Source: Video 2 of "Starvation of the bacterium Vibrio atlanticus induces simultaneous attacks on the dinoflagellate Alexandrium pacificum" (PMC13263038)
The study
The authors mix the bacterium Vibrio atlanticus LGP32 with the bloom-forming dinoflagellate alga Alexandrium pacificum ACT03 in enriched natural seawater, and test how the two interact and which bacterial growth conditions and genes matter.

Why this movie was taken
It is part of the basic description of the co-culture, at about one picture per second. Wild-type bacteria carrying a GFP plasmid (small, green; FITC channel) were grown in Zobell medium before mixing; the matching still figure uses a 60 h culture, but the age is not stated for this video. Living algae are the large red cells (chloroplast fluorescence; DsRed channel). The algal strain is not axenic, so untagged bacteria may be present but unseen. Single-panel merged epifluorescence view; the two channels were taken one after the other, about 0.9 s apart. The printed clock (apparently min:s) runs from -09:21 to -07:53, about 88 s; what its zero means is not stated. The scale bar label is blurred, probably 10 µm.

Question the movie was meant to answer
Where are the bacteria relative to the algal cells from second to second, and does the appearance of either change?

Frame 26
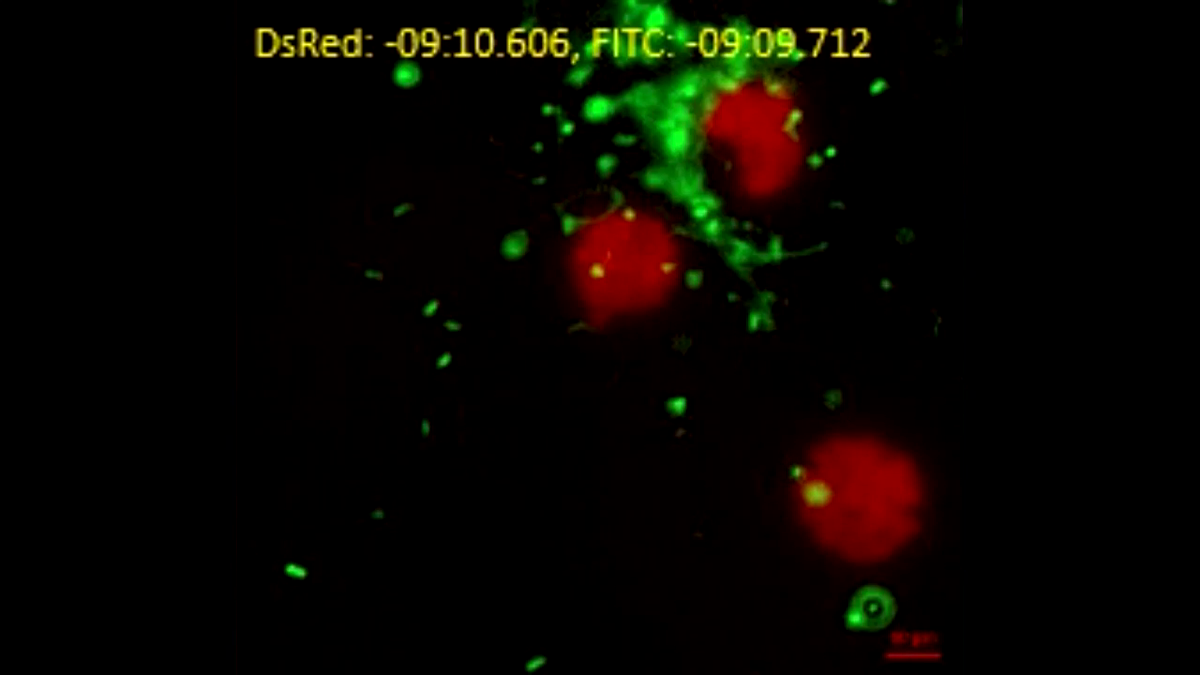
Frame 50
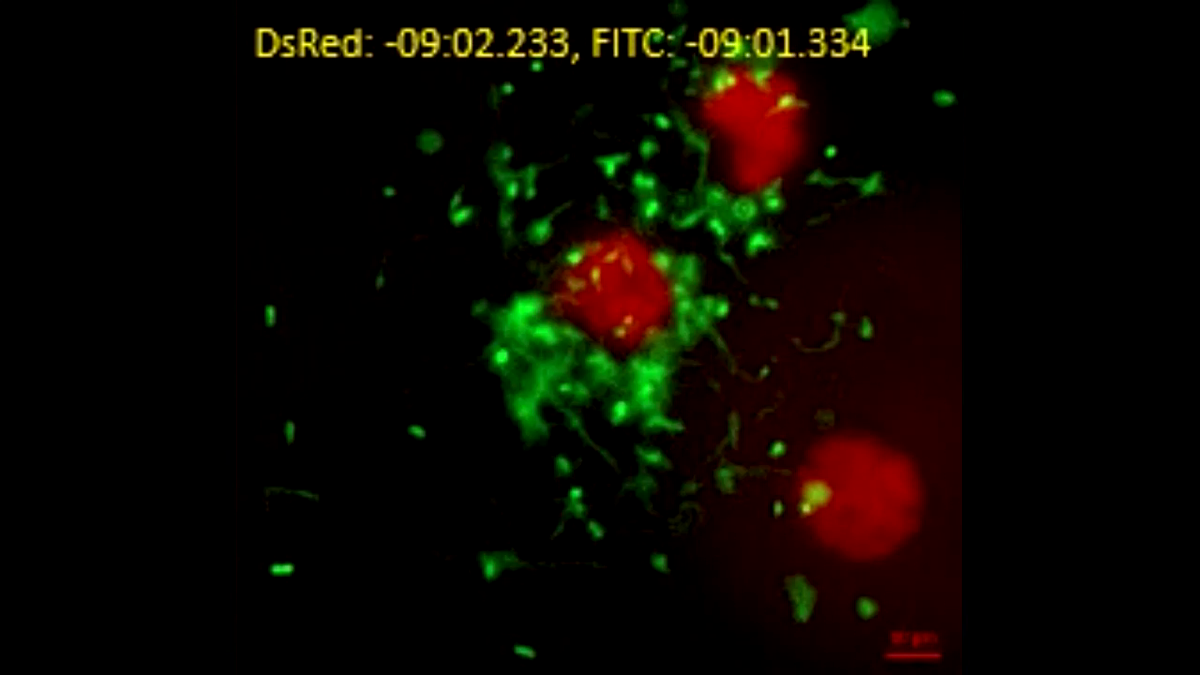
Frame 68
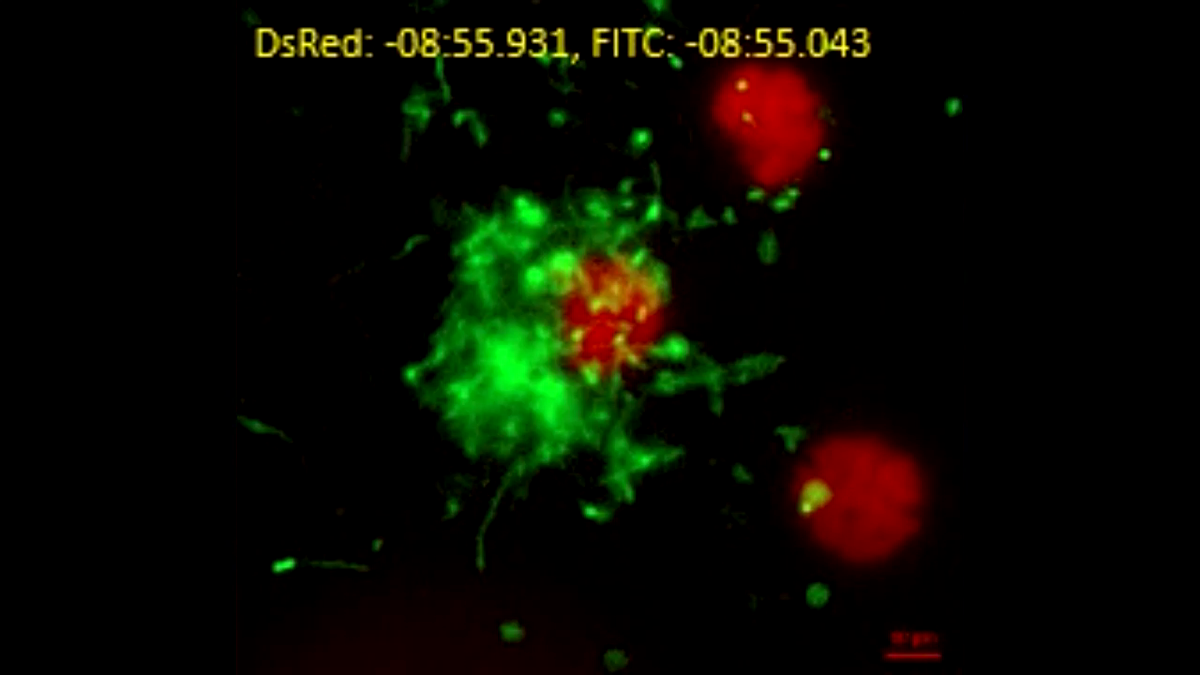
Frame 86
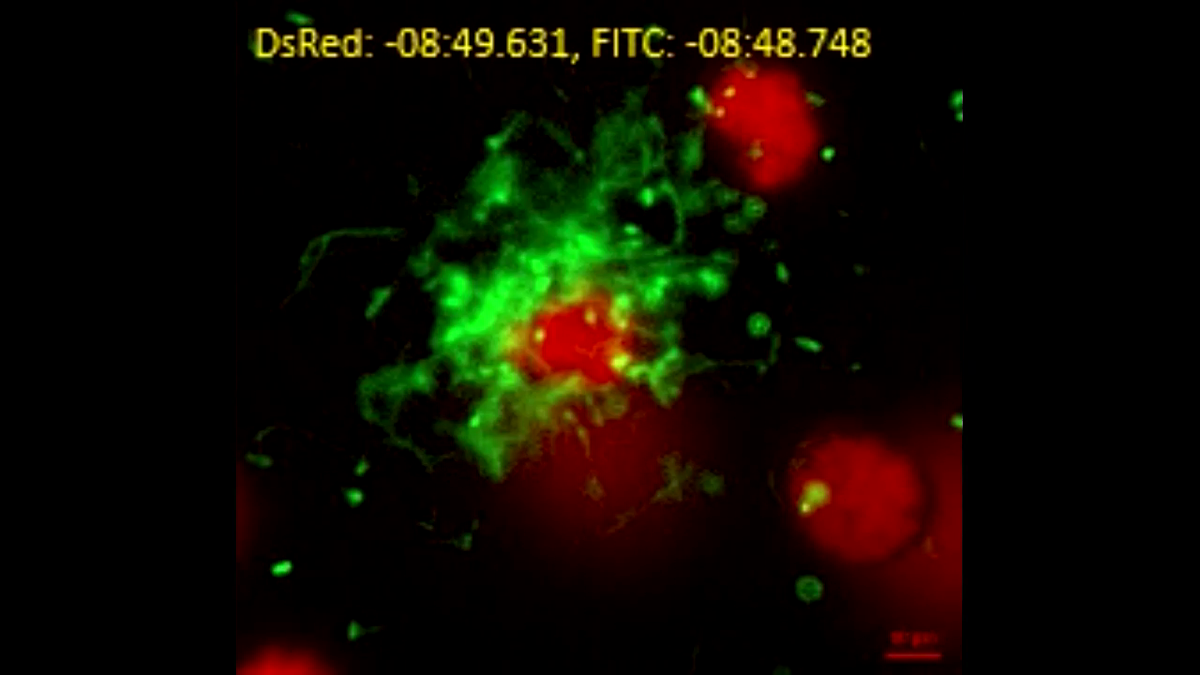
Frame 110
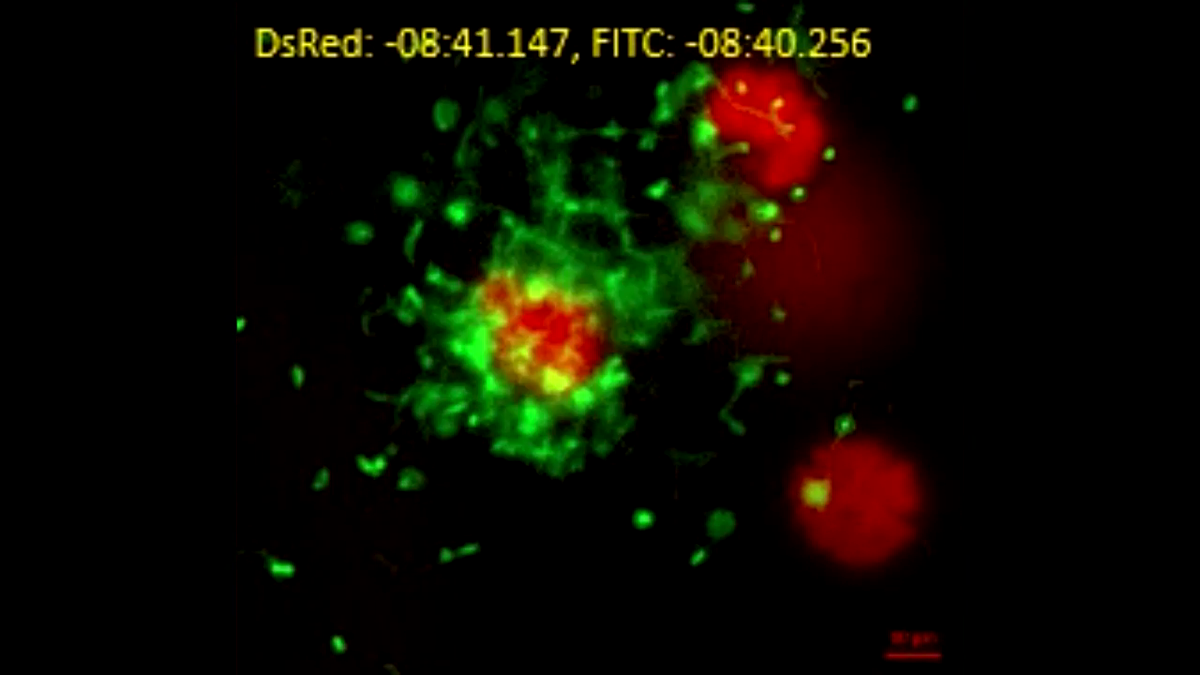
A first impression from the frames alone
The swarm switches from one alga to its neighbour and back within about 75 seconds. Seen: the GFP crowd starts at the wedge-shaped alga, is mainly around the middle alga by -09:02, splits near -08:12, favours the wedge-shaped alga again by -08:07, and bridges both at the end. Established: small molecules diffuse over tens of micrometres in roughly a second, so an unfed plume should fade quickly. Inference: each alga may release attractant in bursts, or bacteria may deplete one source and move to the next. Two leaking cells could then trade one bacterial population, which a simple picture of bacteria accumulating at a dying cell does not predict. Stirring by passing algae could contribute.

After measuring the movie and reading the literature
Bacterial swarm leaves one alga, then returns
In one movie a cloud of marine bacteria shifted from one immobile algal cell to its neighbour for about a minute and then re-formed at the first cell; across the three movies examined a clear return was seen at 1 of 9 swarmed algae, plus one weak case, and its cause is untested.

The tests that would establish a cause (leak dye, flow tracers, non-chemotactic bacteria, z-stack) are absent from these movies. What follows separates the pattern, which is seen, from its mechanism, which is inferred.

Seen: two immobile algae lie side by side. The bacterial crowd starts at the wedge-shaped one, fills the gap, and surrounds the middle one. Green around the wedge alga falls from 149 to below 25 while the middle alga exceeds 400; about 55 s after the first crossover the order reverses, reaching 257 against 57. The wedge alga's share runs 0.91, 0.03, 0.82 and the reversal survives every threshold and radius tried. A third alga never gathers a crowd. Outlines stay similarly sharp. Only about 42 pictures, 2.1 s apart, underlie the 252 frames.

How often? A clear return occurs at 1 of 9 swarmed algae in three movies. In Video 1 one of six shows a weak return, about a third of its first crowd and dependent on threshold. The crowd in Video 4 moves on without a clear return. Return is therefore possible, not typical.

Video 1 bears on the cause. Isolated algae draw crowds that last about 40-55 s at half height, so a neighbour is not needed, and passing algae leave crowds in place. Red chloroplast signal rises with the crowd in 4 of 6 swarmed algae and in 0 of 9 unswarmed immobile ones; of the other two, one was already saturated and one dimmed afterwards. Both swarmed algae in Video 2 brighten and the bystander does not. Swarming thus goes with a change in the alga, but red and green have no fixed order in time, so which comes first is open.

Inferred: injured algae act as separate, temporary attractant sources and free bacteria collect at the strongest. The wedge alga brightened while its crowd was away and rounded up before its second main wave. Renewed release would fit; so would a steady leak briefly outcompeted by the middle alga. 'Trading one population' is not shown, because total green rises eight-fold and the middle alga gains far more than the wedge loses.

The source paper reports brief attacks and movement to a second alga, which it reads as communication; its quorum-sensing mutants still attack. I found no mention of a return or of red brightening, and its scheme is one-way. Gathering at short-lived plumes is well established. This is a modest new case of a known behaviour, resting on one clear example.

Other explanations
1. A steady leak at W briefly outcompeted by M, no second burst (about 22%). FOR: W brightens continuously and its GFP rises while M's is near plateau. AGAINST: second W swarm (257) exceeds the first measured one (149), but part of the first lies under the timestamp strip. The data barely separate this from renewed release.
2. One population trading places, or depleting one source and moving on (about 9%). FOR: W and M GFP anticorrelate (r = -0.67 levels; -0.59 three-picture changes; only -0.18 one-picture changes) and the crowd crosses the gap at fr 32-38. AGAINST: M gains far more than W loses, total changes 8-fold, no filled gap at the return. Dividing space between neighbours forces part of the anticorrelation.
3. Stirring by swimming algae (about 4%). FOR: algae pass near M at fr 136, 158-165, 194, the last at the return. AGAINST: swarms survive earlier passes; Video 1 swarms persist under passing algae. No tracers.
4. Focus or display artefact (about 2%). AGAINST: stable outlines, steady C, threshold-independent result. No z-stack.
5. Coordinated hunting by signalling, suggested by the authors (about 3%). FOR: some neighbours ignored. AGAINST: their luxM, luxR and luxS mutants still attack (Fig 4C).

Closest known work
Nearest: PMC13263038 (source, opened). Same system; reports brief attacks and first-to-second-alga movement. Left as new: one clear return to the first alga, and the red brightening of swarmed algae.
PMC11666058 (opened, passages): model and review of bacteria clustering around nutrient-releasing particles, fast colonisation of ephemeral plumes, plume depletion by clustered bacteria. Same principle; the passages do not describe switching between neighbours. It cites Blackburn 1998, Barbara and Mitchell 2003, Stocker 2008, Smriga 2016, which I did not open.
PMC5742596 (opened, passages): Labrenzia KD531 moves to and lyses diatoms; disrupted cells attract more. Soft agar over days, not single cells over seconds.
PMC12202767, PMC10700628, PMC11559031, PMC12951363: search results only, not opened; no neighbour swap in the openings.

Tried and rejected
Tracking bacteria: impossible at 2.1 s spacing. Population transfer from GFP totals: rejected (8-fold change; field edge cuts W's swarm). Axis profile: passage through the gap on the first switch, not the return.
Video 1 A/B pair: first measured with B's centre about 13 px off (share 0.84 -> 0.17 -> 0.69) and remeasured with corrected centres: 0.83 -> 0.16 -> about 0.57-0.70 at threshold 70, but only 0.69 -> 0.28 -> 0.53 unthresholded. A's GFP rises 53 -> 151 against 459 at first, so the return is weak and share is partly driven by B's fall.
Red claim: a check seemed to show an unswarmed alga (119,31) rising 136 -> 234; tracking shows this was movement (254 -> 224). B dims after its swarm. In a check the B track missed its cell, and the upper-left (UL) red values before about fr 200 are off target; in a check the UL track is valid only through its swarm. A check returned no output.
Early W red in a check is biased by the timestamp mask; a check used. Isolated red spikes in a check are passing algae or tracking slips.
Video 4 motion energy: upper alga 1.98 -> 4.5; first alga 2.6 -> 1.6, then about 2.1, too close to the second cloud's halo to call a return.

